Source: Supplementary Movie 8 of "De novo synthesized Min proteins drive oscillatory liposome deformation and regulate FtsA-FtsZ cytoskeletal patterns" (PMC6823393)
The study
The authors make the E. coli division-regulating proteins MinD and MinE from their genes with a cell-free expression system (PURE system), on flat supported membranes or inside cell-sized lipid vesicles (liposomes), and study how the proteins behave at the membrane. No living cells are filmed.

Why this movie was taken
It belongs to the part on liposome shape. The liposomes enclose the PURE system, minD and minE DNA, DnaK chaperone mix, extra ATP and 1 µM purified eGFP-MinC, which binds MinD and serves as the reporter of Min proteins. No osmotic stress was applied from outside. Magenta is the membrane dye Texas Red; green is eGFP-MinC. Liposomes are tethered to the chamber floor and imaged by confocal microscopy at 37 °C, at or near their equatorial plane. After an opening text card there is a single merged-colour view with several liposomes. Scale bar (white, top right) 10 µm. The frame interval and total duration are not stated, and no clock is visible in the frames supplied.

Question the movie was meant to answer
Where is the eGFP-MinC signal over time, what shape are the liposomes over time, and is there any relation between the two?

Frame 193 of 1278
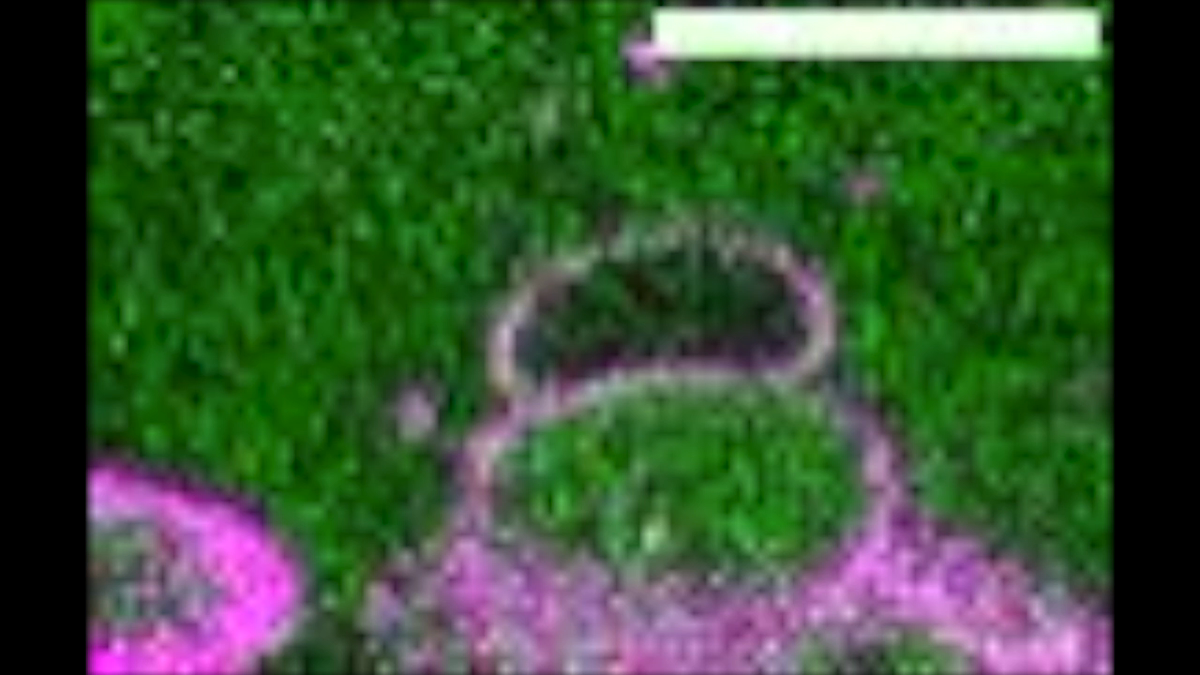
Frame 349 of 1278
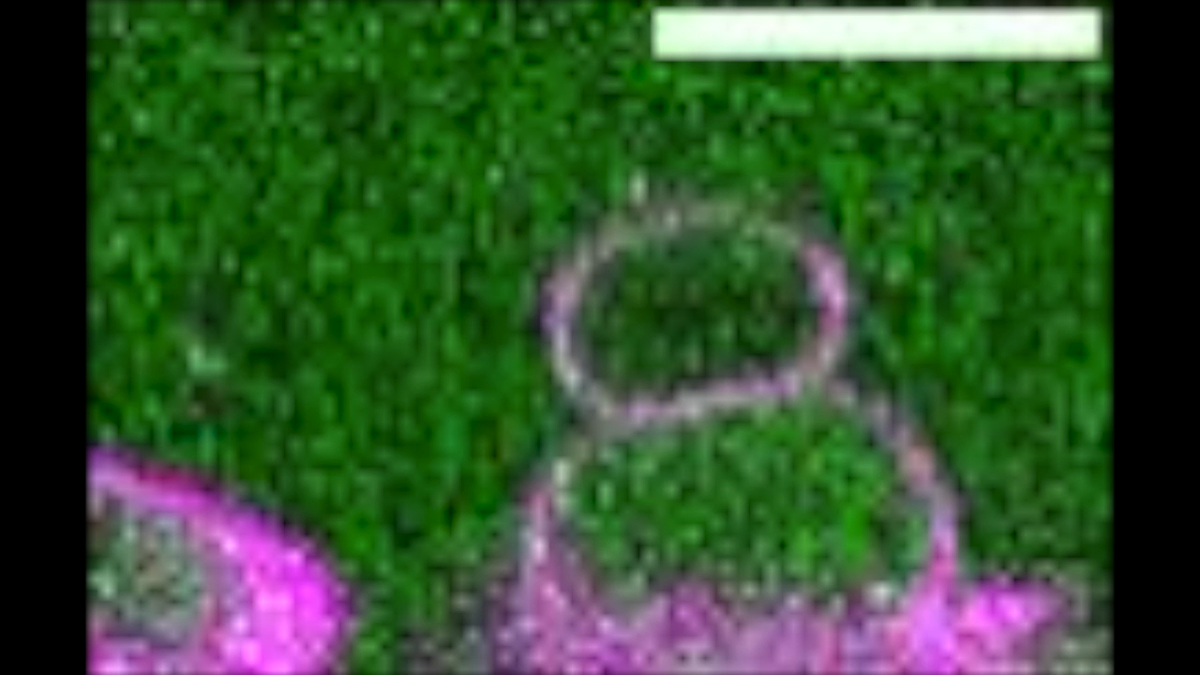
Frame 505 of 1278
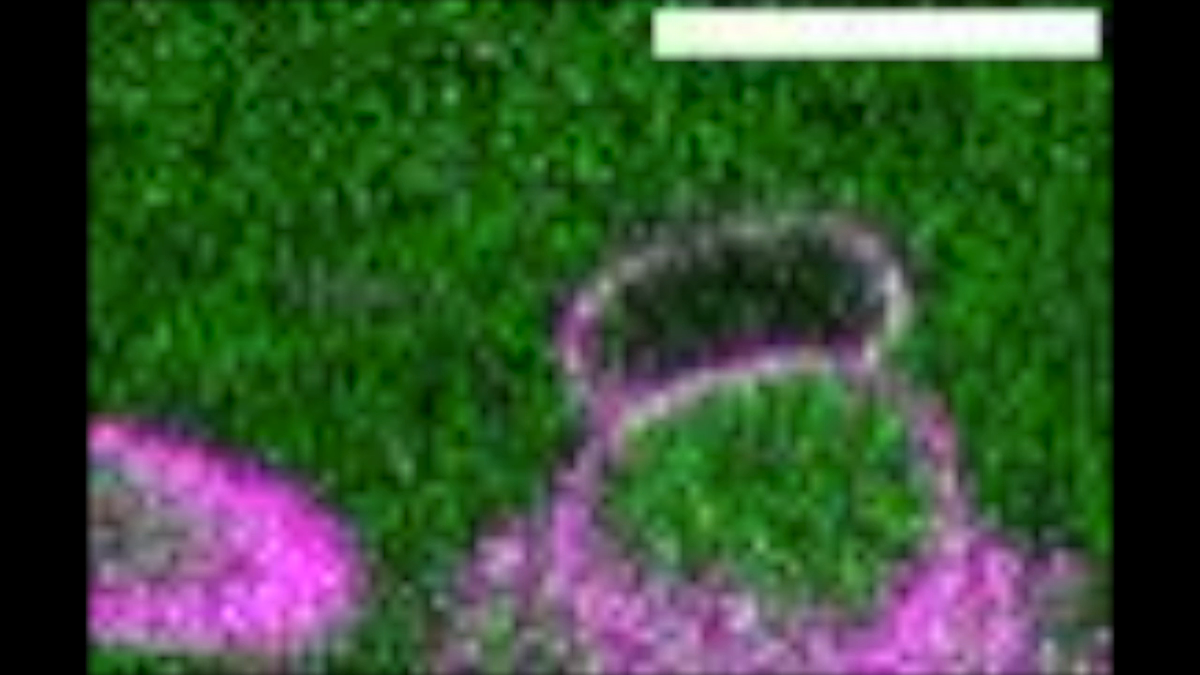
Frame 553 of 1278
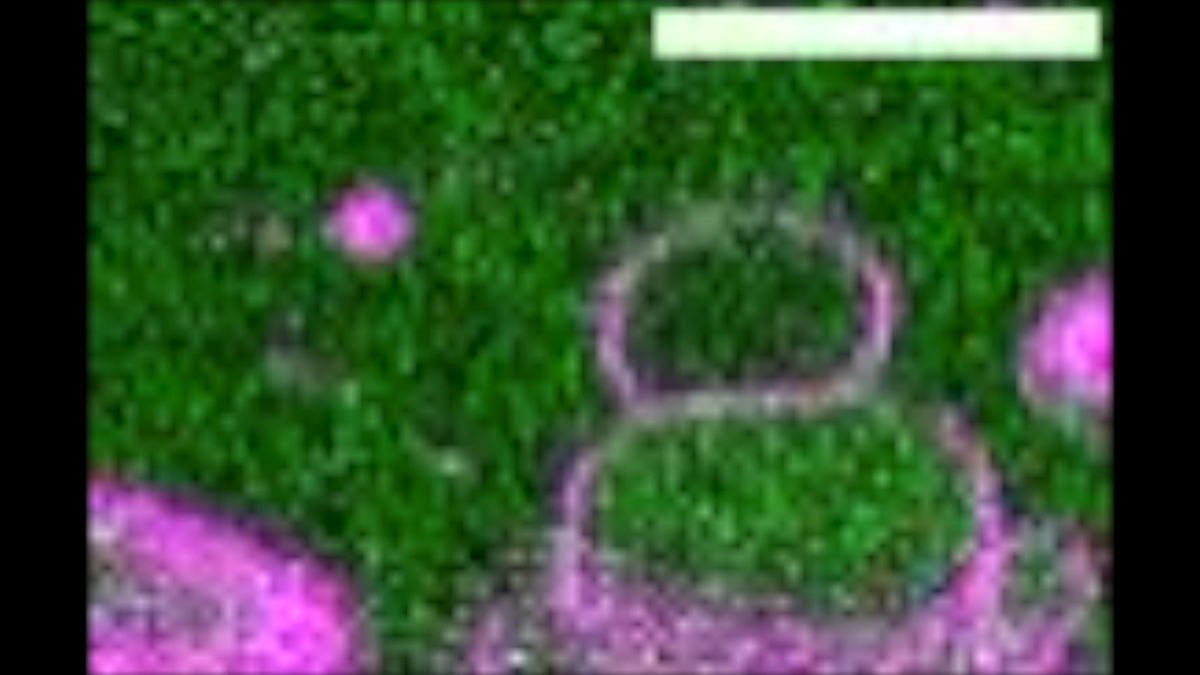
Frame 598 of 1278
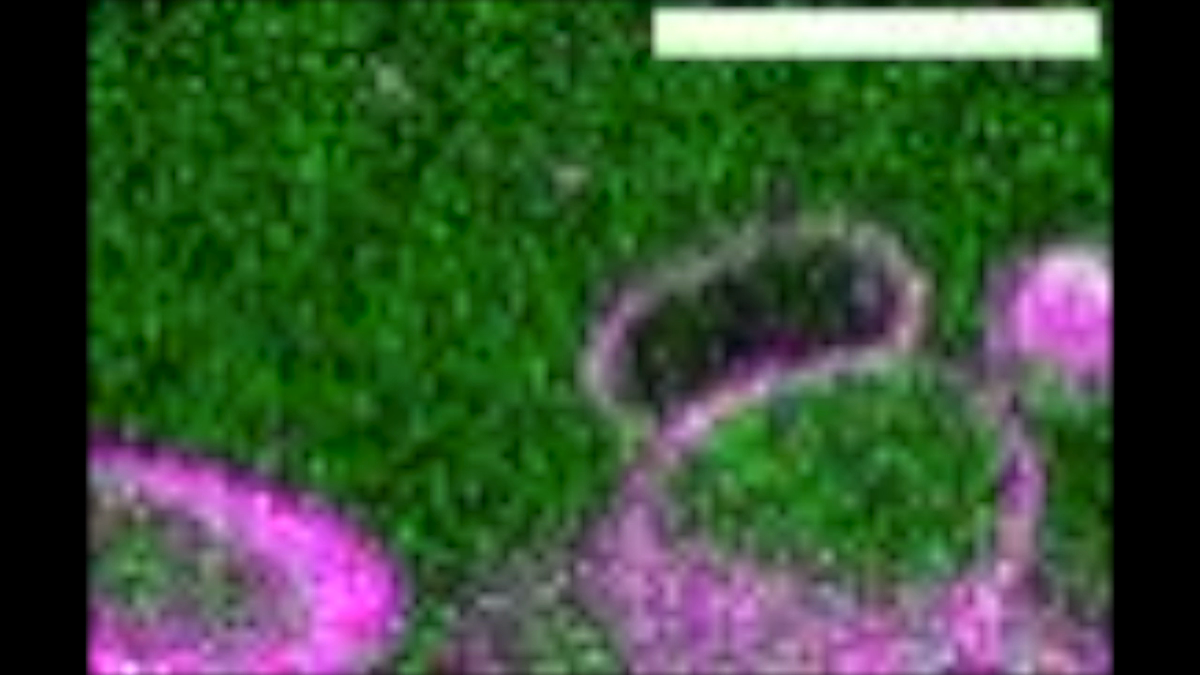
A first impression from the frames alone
Elongation stays full-sized while the Min pulse becomes much shallower. In the frames, the lumen is almost black in early bound phases (175, 282, 353) but only moderately dim in late ones (1063, 1205, 1240), yet the vesicle flattens at least as much late as early. My notes put the lumen loss at 65–70% early and below 40% late, with no fall in aspect ratio. The inference is that shape responds like a switch: once enough MinD is bound, spare area, fixed volume or the contact sets the limit. Alternatively, unlabelled MinD increasingly outnumbers eGFP-MinC, so the reporter understates binding.

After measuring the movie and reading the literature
Weaker protein pulses still flatten one vesicle fully
In one small lipid vesicle followed through eleven protein pulses, flattening stayed about equally strong while the loss of labelled protein from its interior fell to about half, which suggests, but does not prove, a shape response near its limit.

What could not be tested comes first. Membrane MinD and MinE are unlabelled, and only one optical section of one testable liposome exists, so the cause of the effect is open.

What is seen: in each of eleven pulses, labelled protein leaves the interior of a small vesicle and the vesicle flattens against a larger neighbour. The interior loss is 61-71% in the first six pulses and 48, 40 and 36% in the last three. Flattening shows no clear fall: the plateau aspect ratio stays at or above 2.10 by one segmentation and 1.88 by another, in 11 of 11 pulses. The rim is less clear. Its signal just after binding weakens by about a quarter, but its peak height and its level later in the plateau do not fall significantly. The membrane dye has no significant trend, so bleaching or focus is unlikely.

What it may mean: while protein leaves the membrane, each pulse passes through lower binding levels. Shape is near its maximum from roughly 30-40% loss upward in early, middle and late pulses, and graded below. A proportional response learned from early cycles predicts 1.79 for late pulses against 2.20 seen; a saturating response predicts 1.95. Saturation is therefore favoured over proportionality, but not completely. The model remains too low, elongated frames still lengthen slightly with loss (rho 0.25), and at low deficits early frames are more elongated than late ones, though there are very few. A sharp switch is excluded.

Rivals stay open. The unchanged plateau rim signal fits a reporter that understates binding. A less round late resting shape and a slightly larger flattened section fit slow deflation or spare area. Lag may add to the difference between the binding and unbinding limbs.

The pattern was not repeated in 2 movies opened. One Movie 9 liposome has pulses of constant depth; in the other, a later strong pulse leaves it nearly round. MinD alone darkens interiors without elongation.

The paper already plots the observation in Fig. 5b, without commenting on it in the passages read; it discusses fading signals in other liposomes as possible ATP depletion. The nearest outside paper opened, PMC7021675, shows that bound protein and volume-to-area ratio jointly set vesicle shape; PMC7986748 shows tube length following bound MinD. What is left as new is a dose-response reading of one published trace, of modest interest.

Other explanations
1. Reporter understates late Min binding (less eGFP-MinC per membrane MinD or MinE). For: plateau rim signal not clearly lower; onset rim falls only about 25% while lumen amplitude halves; saturating model too low late; bulk MinD and MinE exceed 1 uM MinC. Against: at low matched deficits late frames are less, not more, elongated (few frames); more unlabelled MinD alone should trap more MinC (inference). About 20%. Not excluded; needs labelled MinD.
2. Slowly growing spare area or deflation. For: round-state aspect 1.13-1.28 in cycles 1-8, 1.37-1.43 in 9-11; elongated section 20.7 to 22.6 um2, long axis 7.7 to 8.1 um, round section 23.8 to 22.9 um2. Against: 2D only; incomplete unbinding gives the same round-state trend. About 15%; may act with saturation.
3. Lag or hysteresis. For: on binding, shape crosses 1.65 only after the lumen has dropped to 43-75, and early low-deficit frames stay elongated. Against: flattening lasts 18-38 s while the lumen recovers. The fitted time constant (below 1 s) is not decisive because the model ignores limb differences. About 10% as the sole cause.
4. Artefact (bleaching, focus, display scaling). Against: no significant red trend, background falls only about 8%, Fig. 5b agrees. About 5%.

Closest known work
Nearest: PMC6823393 (source, opened): the same liposome and traces are plotted. Left as new: only the dose-response reading, in one liposome.
PMC7021675 (passages opened): membrane-bound protein sets vesicle shape jointly with volume-to-area ratio, at low coverage, with curvature linear in coverage. Same: geometry limits shape. Differs: static, outside-bound GFP, dumbbells.
PMC7986748 (passages opened): MinDE cycles reversibly deform tubes and flat vesicles; tube length follows bound MinD, which is the opposite of saturation. Differs: other geometry.
PMC11607352 (passages opened): Min with actomyosin in vesicles; not this relation.
PMC6391971 (Litschel 2018): not in the open collection, not read; it could contain a related result.

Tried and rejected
Strict on/off switch: intermediate shapes occur at 10-30% loss. Purely proportional response: R2 0.25 on the last three cycles. Single threshold-crossing frames: noisy and affected by lag; crossing on unbinding as a fraction of the maximum has no significant trend (rho -0.54, p=0.09). Volume from 2D ellipses: prolate and oblate estimates move in opposite directions. Polar contour clips elongated ends. Automatic masks of the second Movie 9 liposome often fail. Search for MinC-MinE competition evidence: the paper opened had no matching passage.

